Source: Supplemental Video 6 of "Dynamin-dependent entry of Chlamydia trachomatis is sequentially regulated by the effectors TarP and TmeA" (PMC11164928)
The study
The authors add elementary bodies (EBs, the infectious form of the bacterium) to cultured cells and use live confocal imaging to follow host actin and the GTPase dynamin 2 during entry. They compare wild-type bacteria with mutants lacking secreted bacterial effectors, and test drugs that act on host proteins.

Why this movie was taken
To look at bacteria and host actin later than in the other movies, with acquisition begun 30 min after EBs were added (MOI 20). The cells are Cos7 (monkey kidney, fibroblast-like), filmed on a spinning disk microscope. There are three panels, all labelled Mock (no drug). Left and middle: actin green (GFP-actin), wild-type EBs (CTL2 WT) red. Right: colours are swapped, with actin red (mRuby-LifeAct) and EBs lacking the effector TmeA (ΔTmeA) green. The other live movies use one image every 20 s for 30 min; the interval and length are not stated for this one. No clock or scale bar is visible.

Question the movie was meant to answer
At this later time, what do individual bacteria do, and does the actin signal at or near them change?

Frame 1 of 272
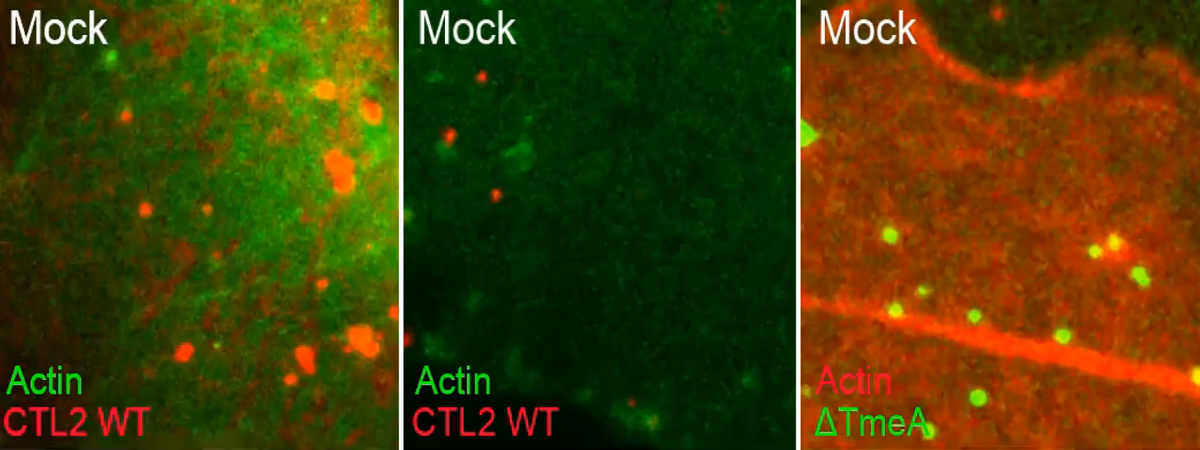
Elementary bodies (EBs) are entering Cos7 cells by making the host remodel its own cortex. From other work, an attached EB injects effectors through its type III secretion system: TarP nucleates and bundles actin, while TmeA activates N-WASP and so Arp2/3-driven branching. The resulting actin pushes membrane around the EB, and dynamin 2 is thought to help pinch off the vesicle. Recruitment is usually brief, and actin disassembles as entry finishes. At 30 min or later, wild-type EBs could therefore be inside, still entering or newly engaging; this movie asks whether actin at individual bacteria still changes, including without TmeA.

Now, most EBs lack a distinct actin coat. In the first wild-type cell, single EBs and larger bodies, probably clumps, lie over a diffuse actin meshwork. In the other wild-type cell, actin is faint except for small patches, one touching an EB. The ΔTmeA cell has a ruffled actin-rich edge and a thick bundle, probably a stress fibre, with EBs beside it. Most of these EBs are bare, but one of a close pair abuts a LifeAct-rich patch, suggesting that local actin assembly can occur without TmeA, perhaps through TarP. Chance overlap remains possible, and one frame cannot separate surface-bound from internalised EBs.

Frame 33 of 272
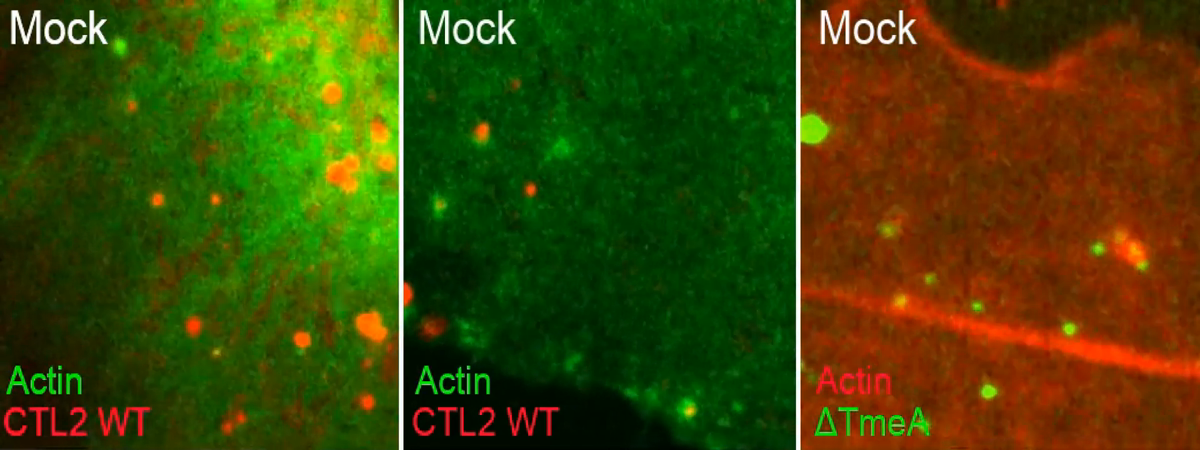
Bacteria without TmeA can still make the host assemble actin late, and each does so on its own schedule. In the ΔTmeA cell, the LifeAct patch beside one EB of the close pair fades, while the neighbouring EB doublet stays bare for most of the interval. Actin then appears at the doublet quickly and by now covers much of it. This strengthens the earlier suggestion of TmeA-independent assembly, probably through TarP, though the patch could also have spread from its neighbour. A solitary EB between the stress fibre and the ruffled edge gains a weaker actin signal. The new patches arise while LifeAct dims overall, so bleaching or contrast drift cannot explain them.

In the sparse wild-type cell, actin remains concentrated at an EB by the margin, and another EB that drifts into view already carries compact actin, while the patch touching a third becomes less distinct. Bacteria, actin patches and margin shift together, so this is cell or stage movement rather than bacterial transport. EBs in the other wild-type cell still lack clear coats.

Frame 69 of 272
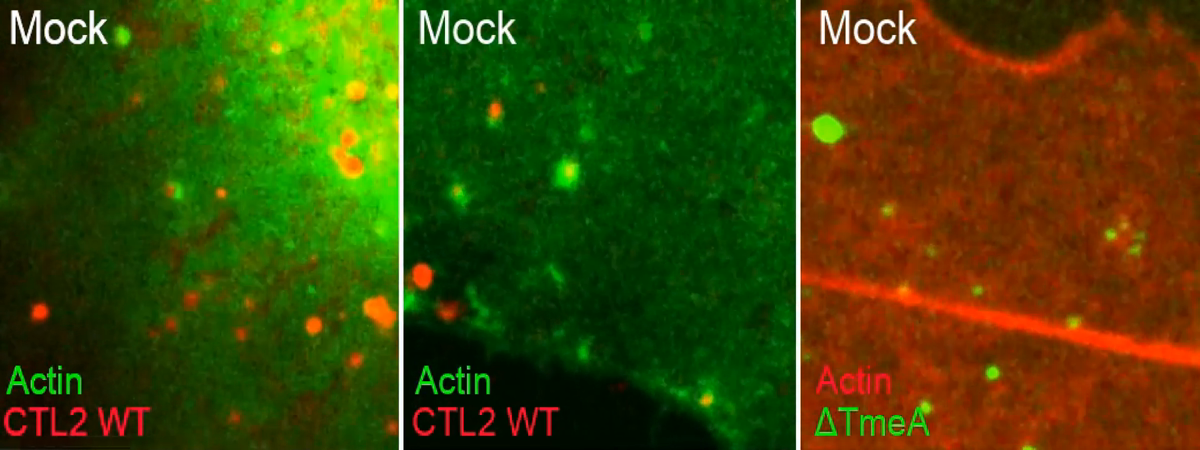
Wild-type EBs are still engaging the host at this late stage, while actin turns over at bacteria lacking TmeA. In the sparse wild-type cell, an EB stays bare for about half the interval, then acquires actin on one side, and its local GFP-actin doubles within about four acquired images until it is surrounded. Actin at its neighbour persists almost unchanged. In the other wild-type cell, a previously bare EB gains a weaker actin patch only near the end. A plausible cause is delayed effector delivery after stable attachment, with TarP and TmeA together driving local polymerisation.

In the ΔTmeA cell, most of the actin over the doublet is lost early, leaving the bacteria and faint residual signal. Just then the solitary EB between the stress fibre and the ruffled edge flares to about twice the surrounding LifeAct and fades again. Actin next swells at an EB beside the stress fibre, then subsides while the bundle remains, so recruitment without TmeA is brief here as well as asynchronous. Disassembly would fit completed entry, but also a failed attempt, since neither internalisation nor vesicle scission is marked here.

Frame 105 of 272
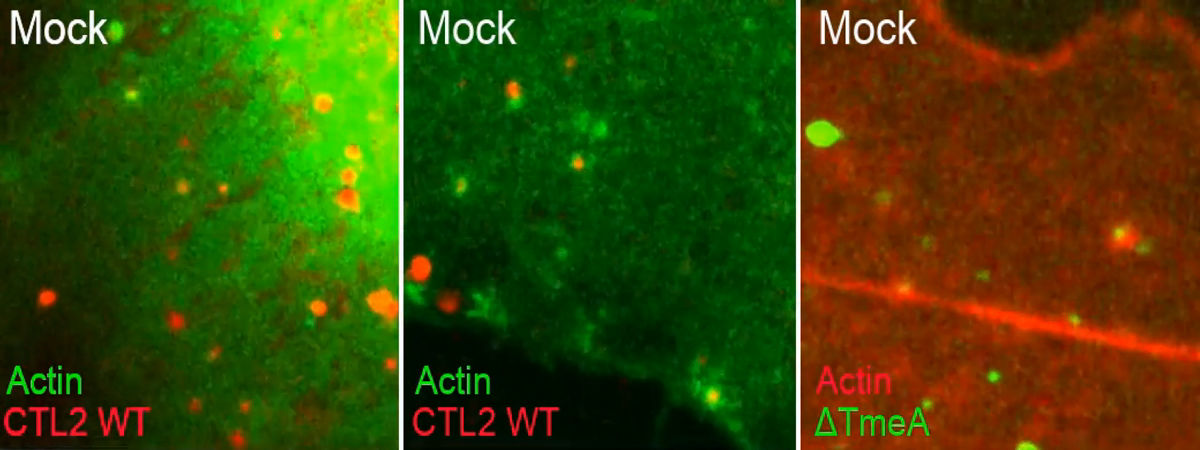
Without TmeA, bacteria can trigger actin assembly more than once, so losing the patch does not mean entry is finished. The solitary EB between the stress fibre and the ruffled edge, which had already flared and faded, flares again to more than twice the surrounding LifeAct, loses it within two or three acquired images, then flashes once more. At the close pair, actin builds, dips and rebuilds in steps around the brighter EB and now largely covers it, while the nearby doublet stays almost bare. These cycles favour repeated, incomplete attempts over the completed entry allowed earlier. TarP alone could start them: in other work TmeA adds little to actin recruitment and turnover, but EBs without it take longer to enter (PMC12203932). Actin flashes around an internalised vacuole remain possible. Flicker at the EB beside the stress fibre is harder to judge against the bundle.

In the sparse wild-type cell, the recently surrounded EB loses actin gradually but stays clearly above its earlier bare level, so it is not fully uncoated. The EB at the margin keeps its actin and ends with a stronger halo. In the other wild-type cell, one EB loses its actin and later regains a weak signal, so recurrence may not be unique to the mutant.

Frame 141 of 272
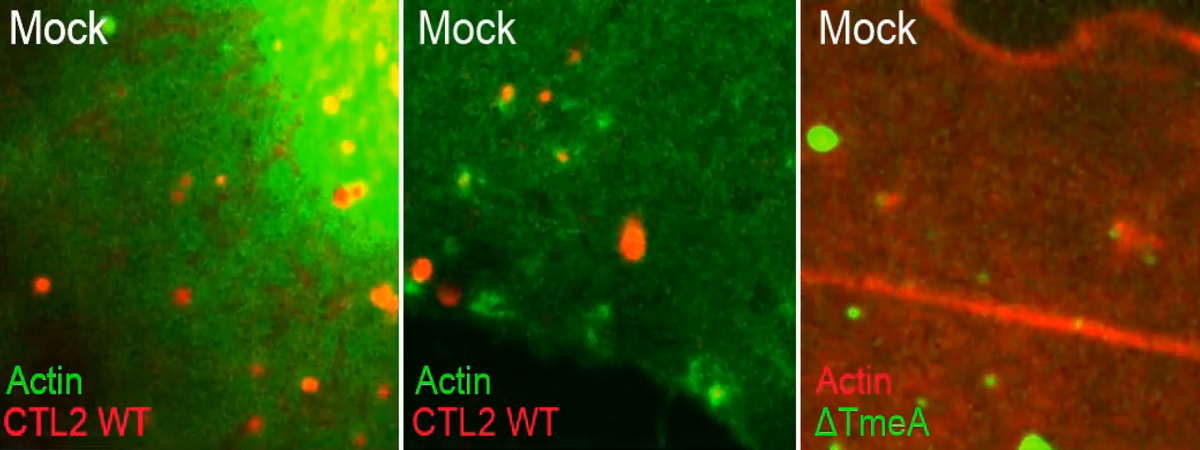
Bacteria without TmeA keep restarting host actin assembly, and now the bursts grow large. The solitary EB far from the stress fibre, the one that flared before, starts nearly bare. LifeAct then builds beside it, swells to a two-lobed mass wider than the bacterium, and shrinks to a small remnant; this burst lasts about seven acquired images, longer than its earlier ones. At the close pair, actin loosens into an arc beside the brighter EB, contracts and spreads again without disappearing, while the doublet remnant nearby stays largely bare. This supports repeated, poorly confined assembly, probably TarP-driven, although ruffling could look similar. A newly seen ΔTmeA EB stays in place but bare, so presence alone does not trigger a burst.

In the sparse wild-type cell, another EB comes into view and remains mostly bare, while a large clump appears abruptly at the end, probably settling from the medium. Actin persists at the marginal EB and, at a lower level, at the EB that was recently surrounded.

In the other wild-type cell, some bare EBs change position while neighbours hardly move, and a cluster in the actin-rich region rearranges. That could be intracellular transport or loose surface attachment; neither membrane nor microtubules are marked.

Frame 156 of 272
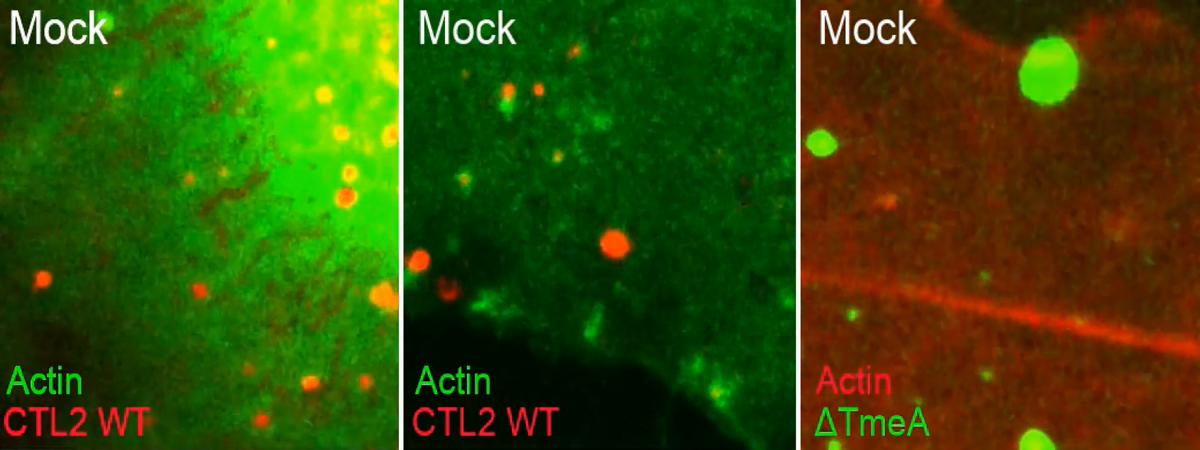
Host actin at the bacteria lacking TmeA keeps collapsing and rebuilding. The two-lobed LifeAct mass at the close pair quickly shrinks, re-forms as a bar between its brighter EB and the doublet remnant, then fades. At the solitary EB nearer the ruffled edge, actin also drops but recovers to a compact patch, more than twice the surrounding signal, that outlasts the pair's second burst. That difference points to local control, probably TarP-driven assembly outpaced by disassembly. The final dimming is less certain, because the stress fibre blurs too.

A large ΔTmeA clump drifts in and shifts within a few frames with no actin response, so it is probably floating above the cell. The wild-type clump rotates and creeps without gaining a halo, suggesting loose attachment.

In the sparse wild-type cell, a small actin patch forms beside one EB, while actin at the marginal EB becomes weaker and more diffuse. In the other wild-type cell, clustered EBs rearrange and some acquire bright rims. Elongated gaps also sharpen in its GFP-actin; similar threads were faintly visible in the bacterial channel earlier, so they are probably organelles such as mitochondria that exclude actin rather than empty spaces. Focus or cell height seems to be changing, so those rims need not mean new polymerisation.

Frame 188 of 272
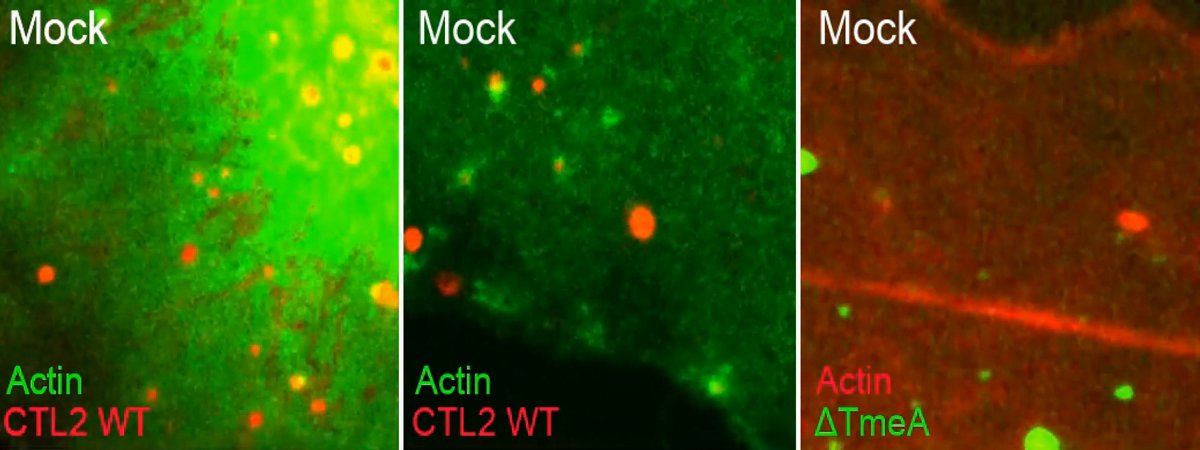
Without TmeA, host actin at the same bacteria still assembles in short bursts. At the solitary EB nearer the ruffled edge, the LifeAct patch weakens, recovers to about the size of its previous flare, almost vanishes, then flashes brightly once near the end. The close pair and the doublet stay weak apart from one brief joint flare, when the doublet gains its strongest actin so far and loses it within two or three acquired images. The pair's site then abruptly builds a mass much larger than the remaining EB signal beside it. Probably TarP keeps starting filaments that do not lead to prompt entry. However, a separate LifeAct spot lasts about four images with no visible EB, so some flashes may be host endocytic or cortical actin, or mark an EB out of focus. A new ΔTmeA EB settles beyond the stress fibre and stays bare; the large clump is gone, fitting a floating one.

In the sparse wild-type cell, actin around the upper EB keeps increasing and becomes more enclosing, and the marginal EB's weakened actin condenses again. Other margin patches dim, favouring local control. The clump still tumbles uncoated. In the other wild-type cell, EBs keep shifting, and rims remain ambiguous.

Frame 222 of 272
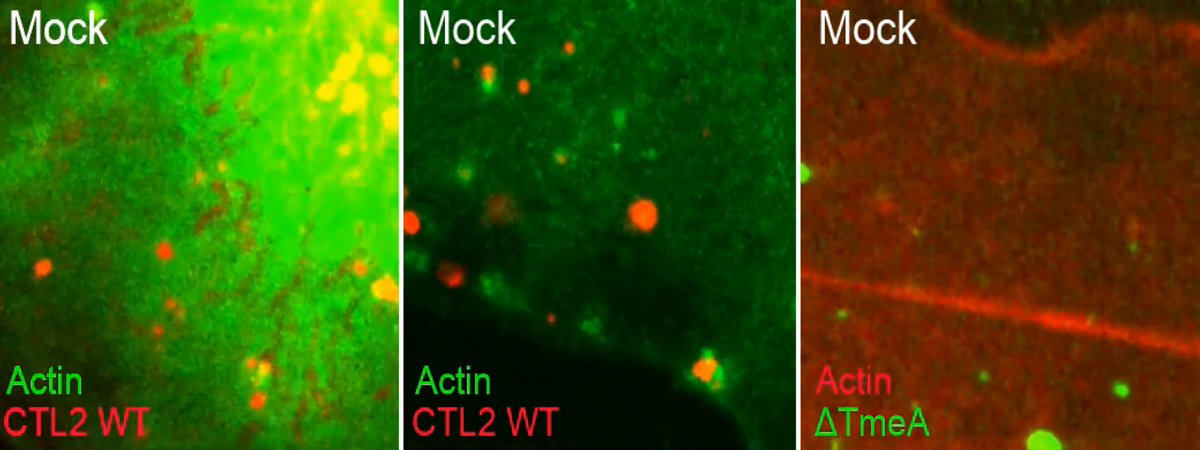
Bacteria without TmeA still trigger short, independent actin bursts. At the close pair, LifeAct fades, flares again as two lobes, then almost vanishes, exposing small EB signals. Actin at the EB nearer the ruffled edge is lost, returns as a bright patch while the pair is dim, and disappears within a few frames; a third flash beside the stress fibre is equally brief. Peaks out of step argue against focus drift and fit TarP-started filaments that are rapidly disassembled, though the stress-fibre flash could be host cortical actin.

In the sparse wild-type cell, the marginal actin patch swells as the EB within it dims, before a large bacterial body abruptly appears inside it and stays. That body therefore cannot simply have started the actin; it probably landed on, or was drawn into, a site already active. The large clump remains uncoated.

In the other wild-type cell, one EB gathers a bright actin patch on its rear side as it moves about three bacterial widths toward a nearly stationary neighbour. The patch then closes over it and fades as it slows. Actin may be pushing it, or surface actin flow may carry both. Another EB moves away without actin, so these are not stage shifts. The clustered EBs' rims merge into general brightness, weakening any case for actin coats.

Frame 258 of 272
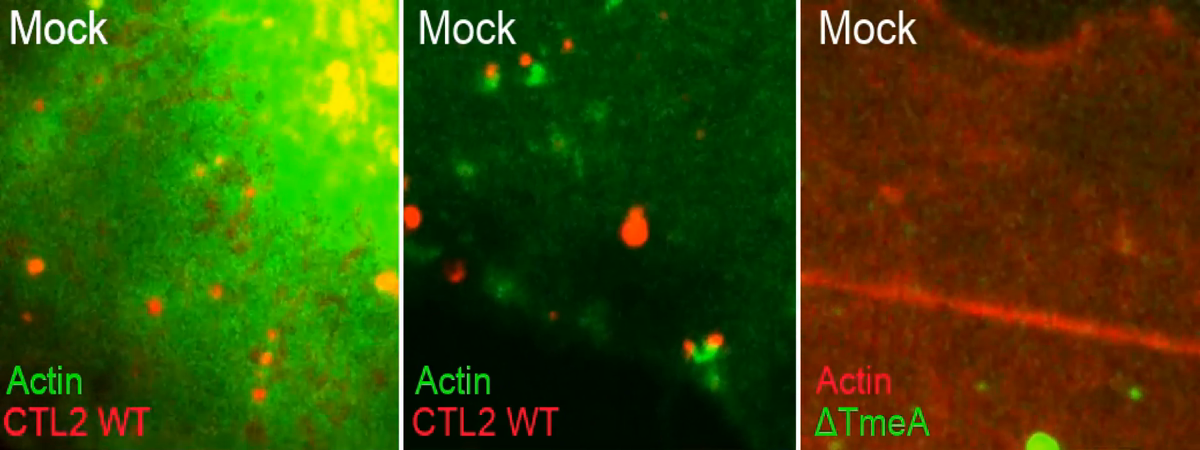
Both strains are still triggering new actin assembly, including at bacteria that had long sat bare. In the ΔTmeA cell, LifeAct flares at the close pair, then at the solitary site nearer the ruffled edge; the first lasts about three acquired images, while the second fades more slowly. The EB that settled beyond the stress fibre stays bare for more than twenty images, gains a mass as wide as itself or wider, nearly three times the surrounding signal, and is bare again three images later without moving away. Bareness therefore does not mean inability. A TarP-driven burst that does not end in entry is the likely explanation.

In the sparse wild-type cell, an EB beside the upper one, bare for some forty images, rapidly gains a patch that is still growing, probably late engagement. The body at the margin separates into two EBs with actin lying between and beneath them, so it was probably a pair or small clump. The EB that was surrounded early and has kept some actin drops out of view within about two images, leaving diffuse actin; it may have moved deeper or out of focus. The large clump grows a protrusion but remains uncoated.

In the other wild-type cell, one uncoated EB moves steadily while another hardly shifts. This favours transport of an internalised bacterium, though surface drift remains possible.

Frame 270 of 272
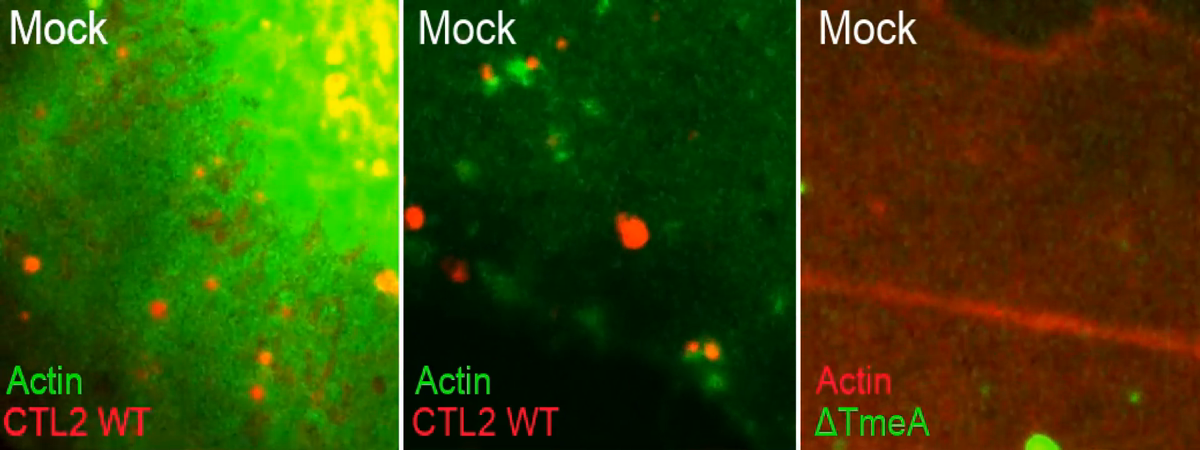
Wild-type bacteria are both losing and gaining host actin as the movie closes. In the sparse cell, GFP-actin between the two marginal EBs thins and is largely gone within a few frames, while the EBs stay and draw closer together and the patch beneath them persists. Such local disassembly fits entry finishing, though internalisation is not marked. The young patch at the upper neighbour swells, then stretches toward the other EB, so nearby sites may share actin. The early-coated EB that had dropped out of view faintly reappears in place, so it had probably shifted in depth. The clump stays uncoated.

In the ΔTmeA cell, LifeAct tightens around the visible EB of the close pair, site of the first of the two latest flares, then fades, which supports bacterial triggering there. The solitary site nearer the ruffled edge, with no clear EB left in view, dims, condenses again, then weakens. The last fading is uncertain because the stress fibre dims too. EBs beyond the fibre stay bare.

In the other wild-type cell, one EB moves away from two nearly stationary neighbours as actin-excluding gaps, perhaps organelles, rearrange. Intracellular transport is plausible; this EB shows no propelling actin tail.

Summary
Attached Chlamydia EBs make host cells polymerise actin locally. From other work, TarP organises most of this through Arp2/3 and formins, while TmeA activates N-WASP, adds little to actin recruitment itself, and helps dynamin 2 complete uptake (PMC12203932). The movie holds each of 89 acquired images for about three frames; at the study's usual 20 s interval that is about 30 min, beginning 30 min after EBs were added. Most EBs lack distinct actin at first and many never gain it; the authors' legend likewise calls most EBs inert and the recruitment residual. In the sparse wild-type cell, a bare EB was enclosed at frames 48–57, lost part of its coat by 105, kept residual actin, and dropped out of view near 243. Two other EBs there held actin for nearly the whole movie, and an EB bare for some forty images recruited it at 258–270. In the ΔTmeA cell, the close pair, a doublet and a solitary EB flared to two or three times the surrounding LifeAct and collapsed out of step. An EB that settled at 171 stayed bare until one burst at 240–246. Large clumps recruited no evident coat. In the denser wild-type cell, EBs moved independently, one with actin behind it.

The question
Largely answered. Late bacteria mostly do nothing visible, but a few gain, keep, lose or regain actin on separate schedules, in both strains. TmeA is therefore not required for recruitment. Mutant bursts usually lasted one to seven images and wild-type actin here lasted longer, but this is not a clear strain difference: only one mutant cell is shown, it carries LifeAct rather than GFP-actin, and in the study's earlier entry movies single EBs of both strains recruit actin for roughly 6–12 images. The long-held wild-type actin may mark stalled bacteria rather than efficient entry. Without membrane, vesicle or inside-outside markers, actin loss cannot be equated with completed entry, and bleaching or depth could explain dimming EBs.

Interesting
1. Actin recurred at the same ΔTmeA sites: the solitary EB near frames 39, 93, 102, 123–141, 150, 168, 186 and 204, and the close pair repeatedly from 87 to 264. This could mean repeated entry attempts that are not completed, perhaps because dynamin 2 is poorly activated without TmeA, or flashes around internalised vacuoles. Recurrence is fairly certain; its meaning is not. Test a dynamin activator, ΔTarP and double mutants, and complementation, using one actin probe and inside-outside staining.

2. Some actin preceded or lacked a visible EB: a mutant-cell spot at 165–174, and a wild-type marginal patch that swelled before a bacterial body appeared within it at 216. Host endocytic sites might flare independently, or active sites might capture more bacteria. Confidence is low because EBs could be out of focus. Fast volumetric imaging with clathrin and dynamin 2 markers, plus uninfected cells, would test this.

3. In the denser wild-type cell, one EB moved about three bacterial widths with bright actin on its trailing side (frames 186–207), while others moved without it (222–270) among actin-excluding, probably organelle-like threads. Actin might push an EB, surface flow might carry both, and tail-free movement could be microtubule transport of internalised EBs. The movement is clear, its cause uncertain. Label microtubules, mitochondria and plasma membrane, then inhibit Arp2/3 or add nocodazole.

